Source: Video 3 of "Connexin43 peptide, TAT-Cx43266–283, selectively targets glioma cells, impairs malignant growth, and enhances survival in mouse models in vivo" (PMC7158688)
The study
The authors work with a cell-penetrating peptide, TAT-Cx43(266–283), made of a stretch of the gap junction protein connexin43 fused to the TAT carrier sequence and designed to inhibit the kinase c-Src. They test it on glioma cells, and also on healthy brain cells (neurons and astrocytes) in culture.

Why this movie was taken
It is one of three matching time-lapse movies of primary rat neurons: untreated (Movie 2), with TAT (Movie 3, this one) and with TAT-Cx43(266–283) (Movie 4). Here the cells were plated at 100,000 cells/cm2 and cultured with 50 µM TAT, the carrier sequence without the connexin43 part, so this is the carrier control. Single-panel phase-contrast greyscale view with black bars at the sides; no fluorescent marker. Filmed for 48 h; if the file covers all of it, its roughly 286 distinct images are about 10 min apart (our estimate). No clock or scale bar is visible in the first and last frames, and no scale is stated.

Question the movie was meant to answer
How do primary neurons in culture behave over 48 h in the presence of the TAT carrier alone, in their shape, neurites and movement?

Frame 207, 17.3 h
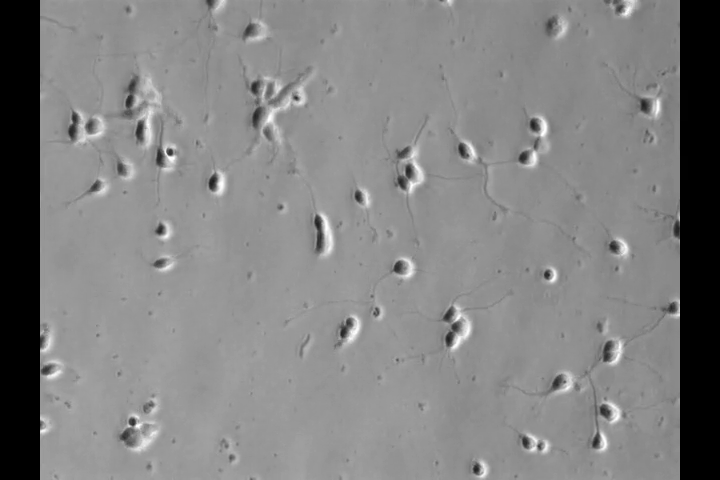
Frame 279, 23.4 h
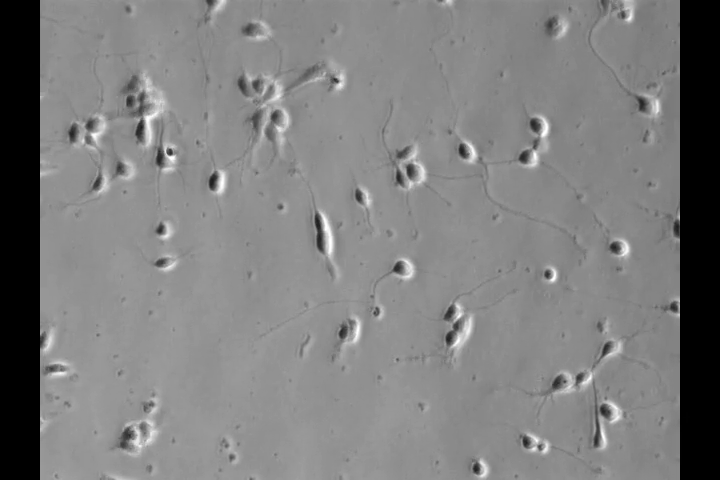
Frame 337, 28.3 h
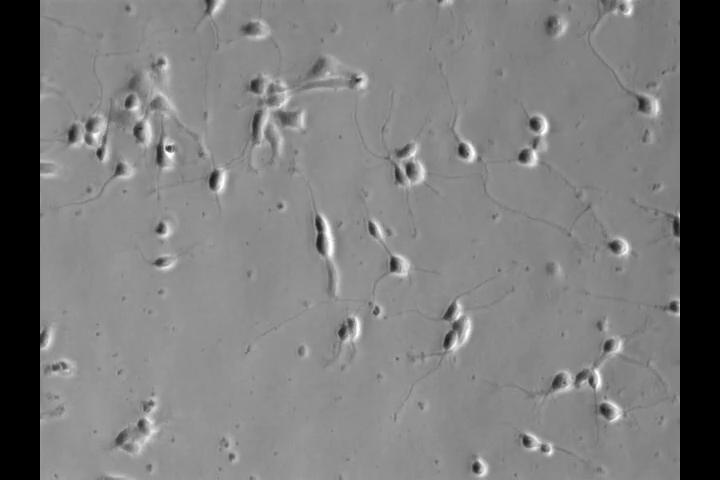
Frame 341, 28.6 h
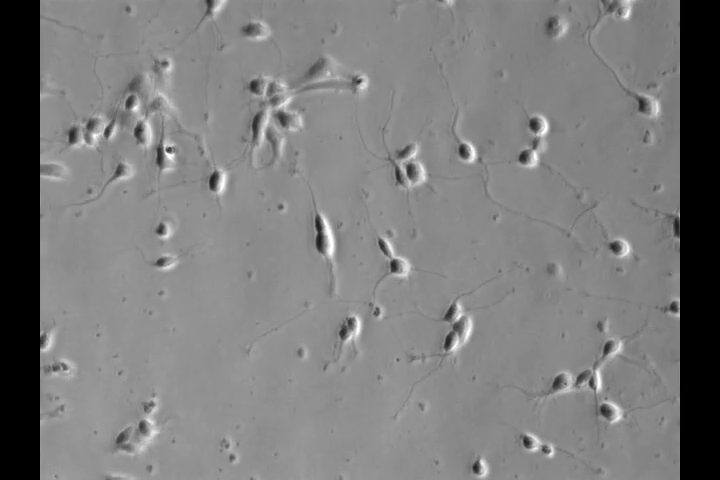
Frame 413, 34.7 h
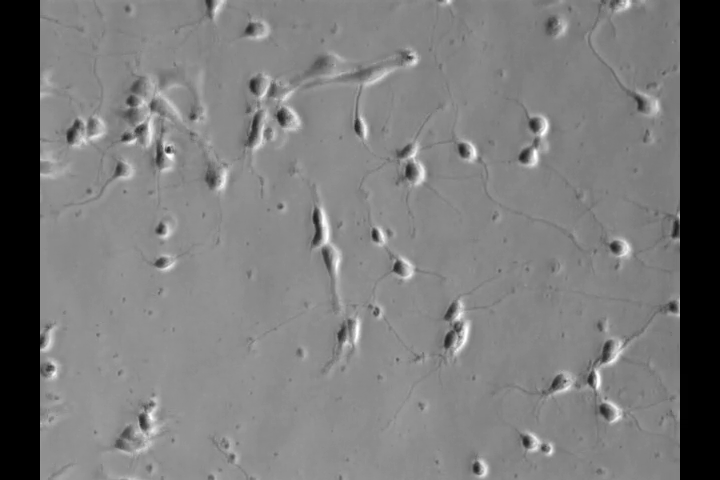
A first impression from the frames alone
A bare round cell elongates only after a migrating cell docks on it, then founds a dividing lineage. Seen: this cell stays round and process-free for about 12 h. A neuron-like cell touches it with a thin process by about 12 h and its soma abuts it by 13.6 h. The pair then lengthens through 17-24 h and grows a thick process from the free end. The lower partner rounds and splits at about 29.6 h, and its lower daughter does so again at about 47.7 h. Inference: docking may supply adhesion or a signal that lets a dormant precursor spread and re-enter the cycle. It is also possible that spreading was simply due. Several other round cells left untouched stay round for the whole movie, which fits the contact idea but is a small sample.

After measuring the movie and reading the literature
Round brain cell lengthens after neuron docks, divides
In a culture of fetal rat brain cells, one round cell stayed still until a migrating neuron-like cell docked on it, then lengthened and began two rounds of division, but another round cell with nothing seen touching it also divided, so docking is not required for division; whether it shaped this one cell is untested.

What would be needed to show that docking causes elongation or division - markers, a perturbation, and the fates of all touched and untouched cells - is missing, and the counts available speak against docking being required.

The sequence itself is real, in one cell. A round cell sits still for over 11 h. A neuron-like neighbour's thin process reaches it by frames 136-140 and the soma slides in at 156-164. The round cell's far edge starts to move near frame 188 and grows a thick process. It splits at about 29.6 h, and its lower daughter at about 47.7 h. The arriving cell stays a separate lobe and later re-emerges with thin neurites, so the round cell, not the visitor, most likely divides.

Four dividers could be traced back to one round cell across the three movies. One is the docked cell. One, in untreated Movie 2, was touched by a neurite only, and had begun to spread before that. One, in Movie 3, divided at 9.7 h without docking, but a small round cell lay 2-8 px away. One, in Movie 4, divided at 3.7 h with its nearest neighbour about 46 px away and no contact visible. That single clean case is enough to show that docking is not required for division in such cultures; it says nothing about what happened in the focal cell.

Elongation is less settled. Four other cells made processes or spread with no contact seen beforehand, so untouched cells do not all stay round. But some do, and none of the untouched ones became as long and bipolar as the focal cell. Its area had also crept up before contact, which fits slow spontaneous spreading or a focus change. The gap measure catches thick contacts and misses thin ones, so unseen neurites remain possible.

The ordinary account is likeliest: progenitors or immature glia from E17.5 forebrain, in 10% serum, filmed from about 7 h after plating, attaching and dividing at scattered times. The carrier is not needed, given the Movie 2 divider. The narrower idea, that a docking neuron gives shape and axis, resembles reviewed neuron-to-radial-glia signalling and rests on one cell. The paper reports only that neuron development and motility were similar; Figs 1, 2, S2 and S3 do not show these events.

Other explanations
(a) Docking triggers cell-cycle entry. For: order of events in 1 cell. Against: 1 of 4 traced dividers divides with no contact seen and 1 more undocked; the focal division comes about 16 h after docking. Not required; a triggering role in this one cell is untested, about 6%.
(b) Contact gives adhesion or an axis, shaping the bipolar elongation but not division. For: 2-4 h delay, alignment with the neuron's process, and no untouched comparator reaching a similar spindle shape. Against: n = 1; other cells spread or polarise untouched; slow area increase before contact. About 17%; not excluded.
(c) The arriving cell elongates or divides. Unlikely (about 2%): its lobe stays separate through division 1 and reappears neurite-bearing; phase contrast cannot prove identity where the cells overlap.
(d) TAT effect: not needed, since 1 cell in untreated Movie 2 spreads and divides twice about 17 h apart.
(e) Focus or drift: could explain the slow area creep, not the later edge advance of about 45 px.

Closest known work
Nearest, PMC7596222 (opened, passages): review; migrating neurons express GGF/neuregulin, which promotes radial glial fibre growth (citing Anton 1997). Same: neuron contact or proximity linked to elongation of a glial/progenitor cell. Differs: perturbation evidence; here one unmarked cell. Left as new: only a filmed single example of soma docking before elongation, with cause untested.
PMC4786577 (opened, passages): immature neurons signal to progenitors by Jag1-Notch. Differs: fate timing in mutants, no docking.
PMC2951355 (opened, passages): time-lapse of dissociated human progenitors at about 93,000/cm2 that retract, round and divide. Differs: human, no docking.
Hatten's 1980s work on neuronal control of astroglial shape is recalled only; searches did not return it.

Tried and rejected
Automatic list of round isolated cells at frame 3 (25 Movie 3, 27 Movie 2, 35 Movie 4) was used to pick comparators by eye; a full fate table was not made, because many leave, die or are neurons. The gap measure was run on all 4 traced dividers: at the high threshold it splits a cell from its own halo (gaps of 2 px even when nothing is near), so only the low threshold is used, and the 2-3 px values among the 40-50 px ones in Movie 4 are likely the cell's own halo (inference). It changed one verdict: Movie 3 (351,325) is no longer called untouched. Movie 3 (619,251), reached by a neurite from about frame 192 and compact to about 500, may itself be a neuron and is not used as proof that contact is insufficient. A suspected division of Movie 4 (302,428) near frame 532 was rejected. Masks merge docked cells. Mitoses inside clusters were not scored. No statistics: 4 dividers are too few.

